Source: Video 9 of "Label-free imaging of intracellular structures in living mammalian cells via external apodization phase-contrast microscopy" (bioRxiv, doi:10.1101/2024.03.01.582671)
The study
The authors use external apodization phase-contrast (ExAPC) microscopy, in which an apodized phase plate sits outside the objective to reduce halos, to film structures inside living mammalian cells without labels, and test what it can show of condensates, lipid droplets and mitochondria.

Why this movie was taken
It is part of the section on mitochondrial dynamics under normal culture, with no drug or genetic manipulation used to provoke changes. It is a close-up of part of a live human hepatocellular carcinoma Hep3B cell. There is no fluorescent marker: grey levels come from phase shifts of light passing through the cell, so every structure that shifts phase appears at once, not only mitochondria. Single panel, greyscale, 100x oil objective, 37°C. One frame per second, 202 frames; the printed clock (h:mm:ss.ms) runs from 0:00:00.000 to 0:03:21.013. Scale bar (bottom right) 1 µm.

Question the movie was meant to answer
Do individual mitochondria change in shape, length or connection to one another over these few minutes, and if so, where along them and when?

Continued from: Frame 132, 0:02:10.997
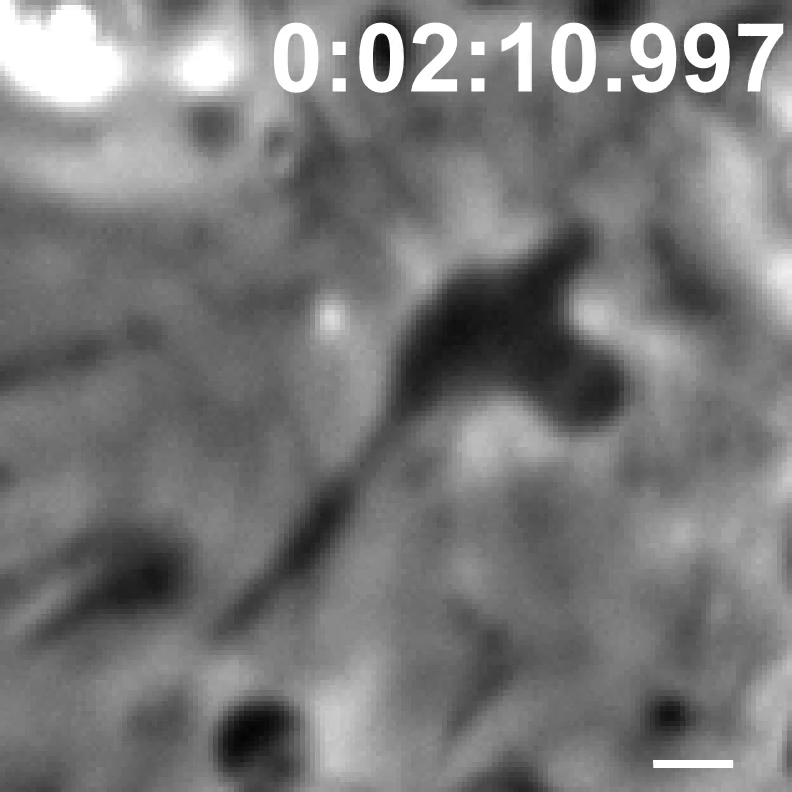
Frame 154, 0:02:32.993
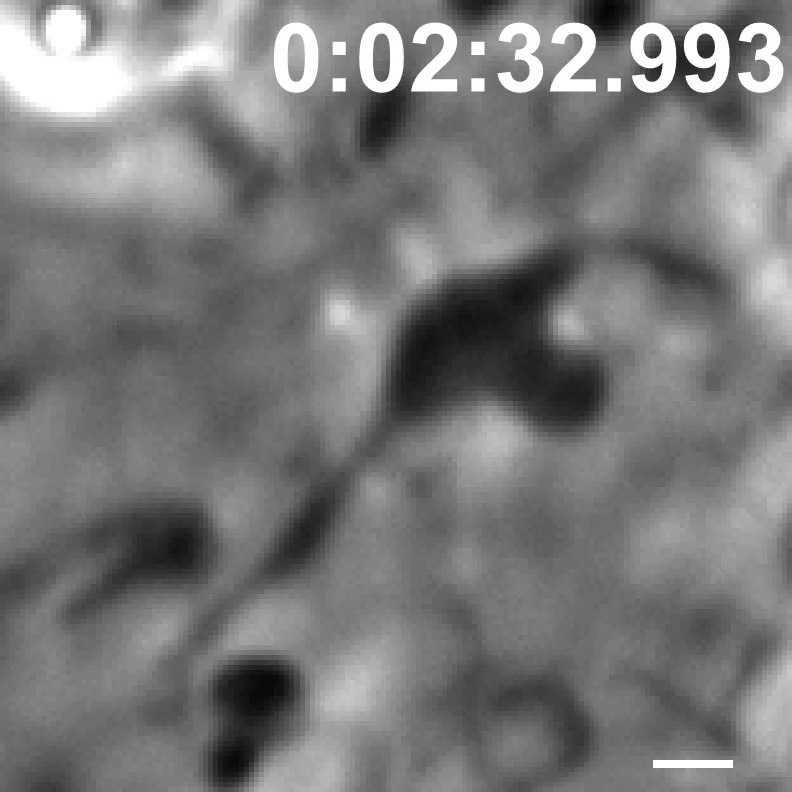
The mitochondrion may be gaining a connection at its fork, the strongest candidate so far. The slender thread beside it swings and arches over until, by about 146–149 s, a pale bridge runs from its end to the thin arm, closing a gap of almost 1 µm. The bridge holds through 153 s. If the thread is a mitochondrial tubule, this could be tethering or the start of fusion by mitofusins and OPA1, but overlap would look the same and no exchange of matrix is shown.

The tail reaches about 0.5 µm further, with its midway swelling intact and its neck paler than at 131 s but unbroken, so it is still not dividing.

The two-pronged body advances about 0.5 µm toward the tail, mostly by 142 s; it is perhaps a branched or folded mitochondrion, and it stays separate. The larger round body moves about 0.6 µm, mainly in the last four seconds, and the smaller one reappears attached to it, strengthening the idea that they travel together. A ring re-enters by 146 s, possibly the one that left.

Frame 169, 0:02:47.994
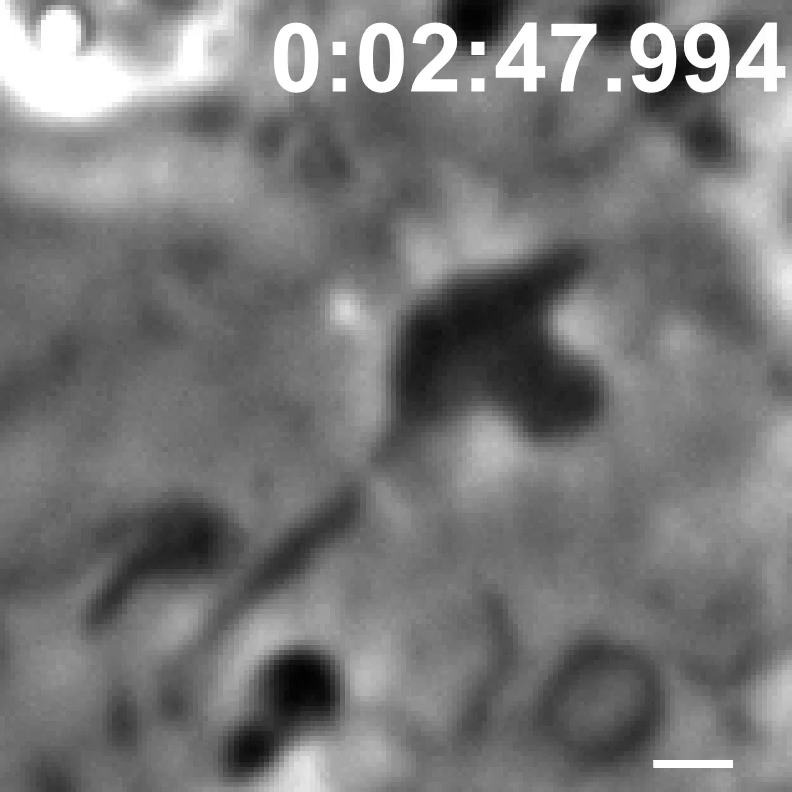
The mitochondrion's neck now gives the movie's best candidate for division. The tail bends at the neck around 156 s, straightens by 158 s, and thins to a faint strand by 160–163 s. From about 166 s a pale gap of roughly 0.4 µm separates the body's drawn-out point from the tail's blunt end, which is slightly offset. The gap persists and fades further toward background at 168 s, and the swelling has spread into an even rod. Pulling on a thinned neck, perhaps with DRP1 constriction, could sever it. However, two or three seconds are too few to exclude a defocused or unresolvably thin bridge, and this neck already faded almost completely at about 18–20 s and came back.

At the fork, the bridge weakens from about 160 s and is gone by 163 s, so the thin arm ends freely and the earlier fusion candidate is weaker.

The pronged body backs off until about 160 s, then advances roughly 0.8 µm toward the tail; one prong fades. The paired round bodies shift together, supporting joint transport. A granule flanks the ring at 158–161 s, then disappears without evident fusion.

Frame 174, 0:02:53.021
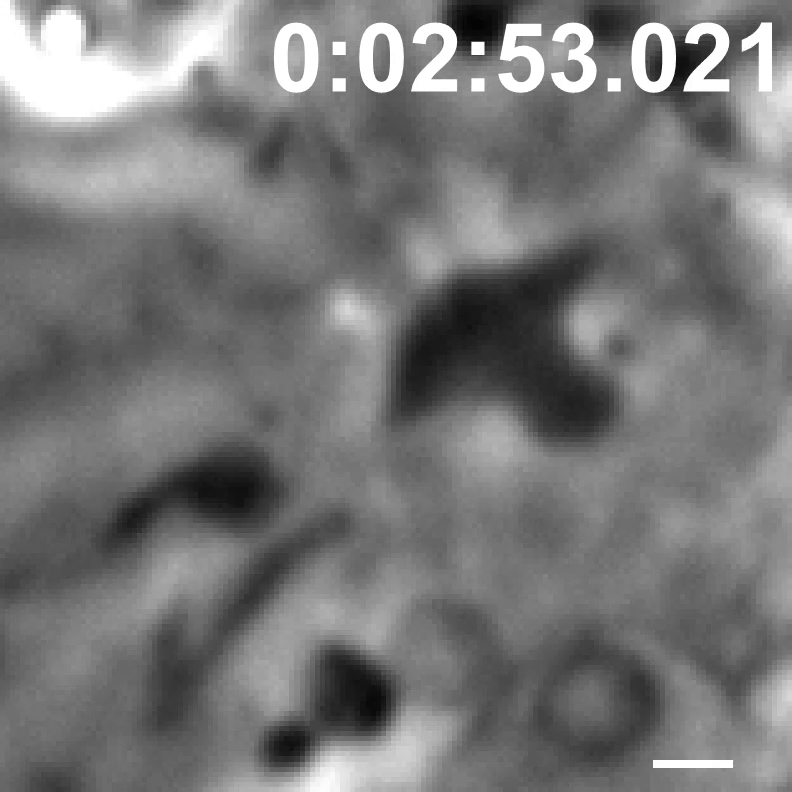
The mitochondrion has probably now divided at its neck. The body's drawn-out point shrinks to a tiny knob by 170 s and is absorbed into the body's corner by 172 s, while the tail's near end stays sharp and draws back slightly the other way. The gap widens from about 0.4 to 1.4 µm. A stub that retracts while the tail recedes fits membrane recoil after scission far better than defocus, and it did not accompany the neck's earlier fading at about 18–20 s. In other mammalian cells, a thin tail drawn from a mitochondrial body by tensile force can disconnect at the body-tail junction, with DRP1/MFF and wrapping ER involved [PMC10998583]; this looks similar, but neither DRP1 nor ER is visible here.

A second break may occur at the tail's other end. By 170 s the pronged body's thin arm appears as a continuous arc reaching toward the tail's far end. At about 171 s the arc parts midway: the pronged body shifts about 0.7 µm with its shortened prong, while the outer piece stays against the tail, forming a V. The body and tail may therefore have been linked, which weakens my earlier view of them as separate, although overlapping threads could mimic both the link and the V.

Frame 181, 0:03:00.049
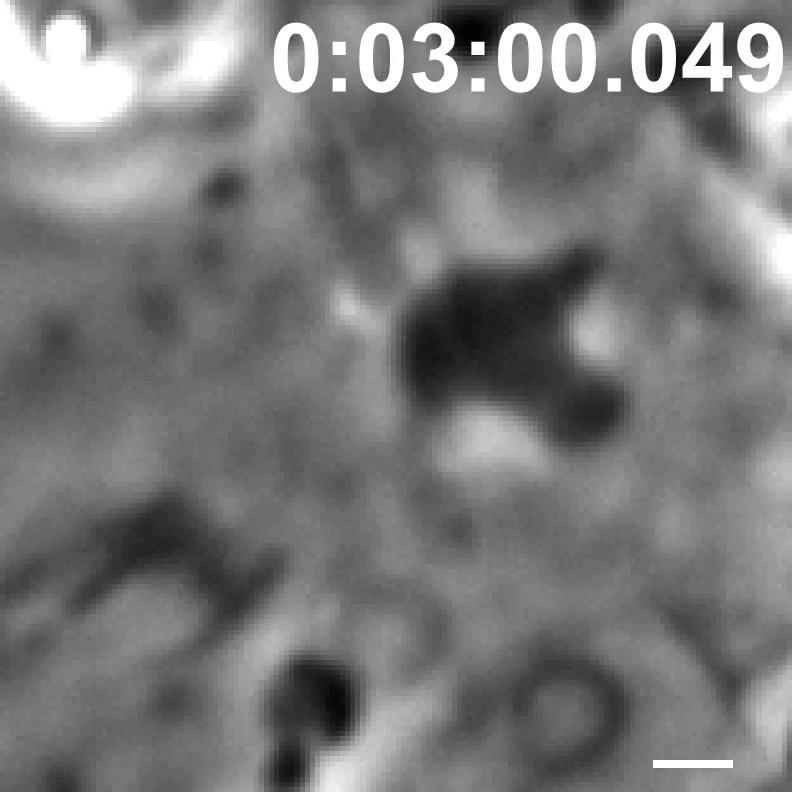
The mitochondrion's division now looks secure, as its two products keep separating. The body briefly re-forms a short point toward the tail at 174 s, perhaps a last tether pulling on it, then rounds off by about 178 s. That rounding fits membrane relaxing once tension is lost. The gap grows to roughly 2.5 µm, though some of that may be the tail's ends leaving focus, since its far part fades as its near end draws back.

The severed tail then gains a possible new link to the pronged body. The outer arm of the V closes against the tail by about 175 s. From 178 s a strand stands out along the tail's side, and by 180 s it bridges to the pronged body, which has shifted about 0.9 µm and paled. This could be renewed tethering or early fusion after the 171 s break, but one second of contact between defocusing threads could equally be overlap.

The ring drifts about 0.4 µm and stays closed.

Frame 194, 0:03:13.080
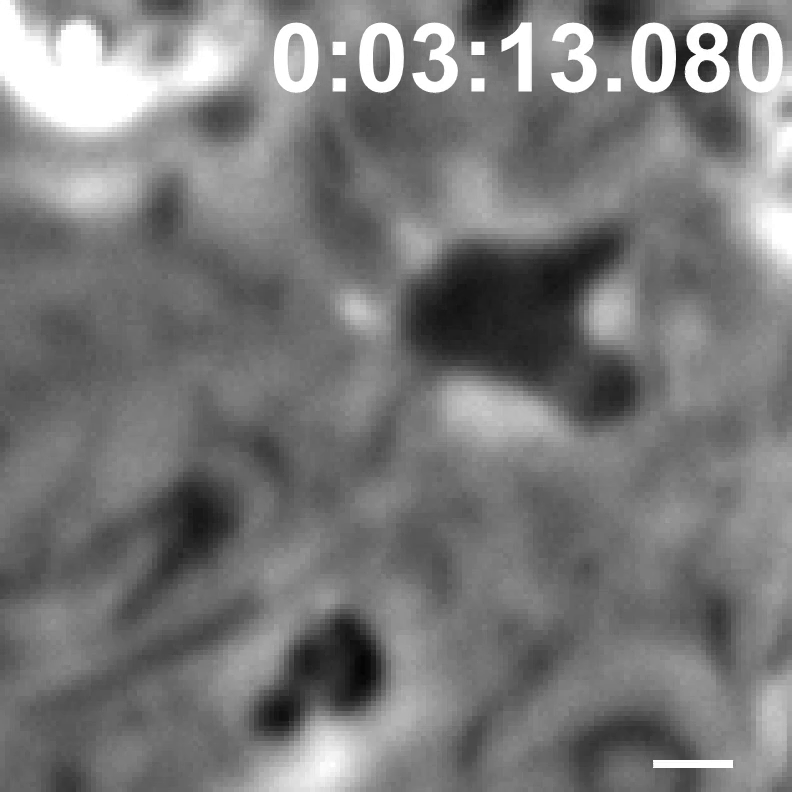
The rounded mitochondrion seems to send out a new thin process. A faint thread appears at its tail-side corner from about 182 s, lengthens to almost 2 µm toward its former tail at 189–191 s, and is still partly visible at 193 s. No such thread was visible while the body rounded up and the gap widened, which favours a freshly drawn tubule over a persisting tether, although an overlapping filament or a tether coming back into focus remains possible. Thin tubules that rapidly extend from mitochondria and retract are driven by the motor KIF5B in other cells [PMC7478960]. The thread ends over 1 µm short of the tail at 189 s, so the parts remain separated and scission remains probable.

The severed tail loses its possible link to the pronged body by 181 s. They come close again around 187–189 s, yet by 193 s the tail lies apart as a slender rod, favouring overlap or transient tethering over fusion. A short rod appears nearby at 182 s and stays almost in place until 191 s. At 192 s it is gone and a similar body lies about 1.3 µm away beside the mitochondrion, probably a dart by the same organelle.

The paired round bodies swivel about each other by 186 s, then travel about 1 µm together, good evidence that they are physically joined. The ring moves off by about 0.8 µm after 191 s, probably transport.

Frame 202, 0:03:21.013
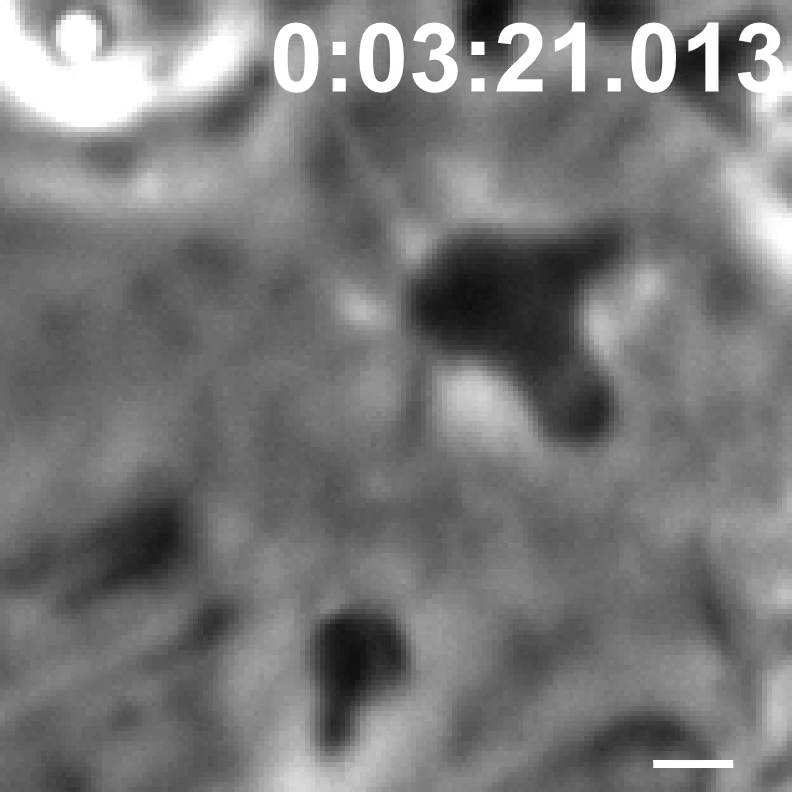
The two probable division products stay apart to the end of the movie, so scission remains likely but unproven. The faint thread at the mitochondrion's corner turns steeper and shortens to about 1 µm by 201 s, now ending well short of the tail. Its persistence at that corner favours a thin tubule drawn from the body over chance overlap, and weakens the idea of a tether still holding the tail, unless its far part has left focus. The tail backs off about 0.5 µm, leaving only its near end distinct. In the last second the blunt lobe swings about 0.4 µm inward, so the body is still being pulled.

The pronged body retreats about 0.6 µm while its prongs close into one wedge by 196 s, probably folding or rotating. The smaller round body pivots beneath its partner and stays joined by a stalk, which supports physical attachment but not fusion. A tiny granule appears at 196 s, covers about 0.8 µm in one second, then fades, a speed fitting motor transport.

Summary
In this cytoplasm, forces probably from motors and the cytoskeleton keep reshaping a mitochondrion, identified by shape alone, whose dense matrix can shift along its length. At 0 s it has a swollen body, a two-armed fork and a continuous tail about 4 µm long. Until about 150 s its tail repeatedly lengthens, shortens, beads and smooths while its neck thins and recovers. The neck nearly vanishes at 18–20 s and is dense again by 30 s, and pales again around 59 and 69 s. Its fork arms also bend and change thickness, partly through focus.

The neck fades to a strand at 160–163 s, and a gap is visible from about 166 s. Between 168 and 172 s the body's point retracts, the gap widening to about 1.4 µm by 173 s, so the mitochondrion has probably divided; the authors present this movie as mitochondrial fission. The two parts remain apart at 201 s, although much of the tail has faded. Around them, vesicles, granules and a probable lipid droplet move in bursts, some reversing direction, which fits microtubule transport.

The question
The movie answers most of it. It clearly shows shape change: the tail and fork differ among 0, 74 and 113 s, and consecutive frames show that much of this reverses. Loss of connection is probable at the body-tail neck, with thinning at 160–163 s, a gap from 166 s, and retraction and separation at 168–180 s. A gap alone would not suffice, because the neck also faded at 18–20 s and came back; the retraction and lasting separation make this one different. A faint thread at the body's corner from about 182 to 201 s appears only after the body has rounded up and ends short of the tail, so it is more likely a new tubule than a surviving tether, but complete membrane scission is not directly shown.

Gain of connection is not established. The bridge at the fork (about 146–159 s) was gone by 163 s, and the tail's link to the pronged body (180 s) by 181 s. Overlap, defocus and the lack of a mitochondrial marker limit both readings.

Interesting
1. The neck thins and recovers several times before its probable break. Reversible constriction of the matrix is known in neurons and HepG2 cells [PMC5472732], and mechanically thinned mitochondria recover instead of dividing when DRP1 is depleted [PMC5679753]. Here the open question is what made the last thinning final: sustained tension or late DRP1 recruitment. Confidence is moderate for reversibility, low for cause. Imaging matrix and outer-membrane markers with tagged DRP1, with and without brief nocodazole treatment, would test this.

2. The division resembles tail-autotomy fission, in which a tail drawn out by tensile force disconnects from the body and may carry mitochondrial DNA or none [PMC10998583]. After the break the body rounds off by 178 s, then a new thin thread leaves the same corner, as if it were being pulled out again. Confidence is low to moderate. Super-resolution membrane imaging, matrix photoactivation, a nucleoid label and kinesin labelling would help.

3. The probable lipid droplet jumps about 0.8 µm at 112–113 s as a slender thread beside the fork swings upright; the thread tilts again when the droplet leaves by 118 s. Passing cargo may push neighbouring organelles. Confidence is low, because the droplet's halo obscures the contact. Three-dimensional imaging of labelled droplets, mitochondria and microtubules, or moving droplets with optical tweezers, would test it.

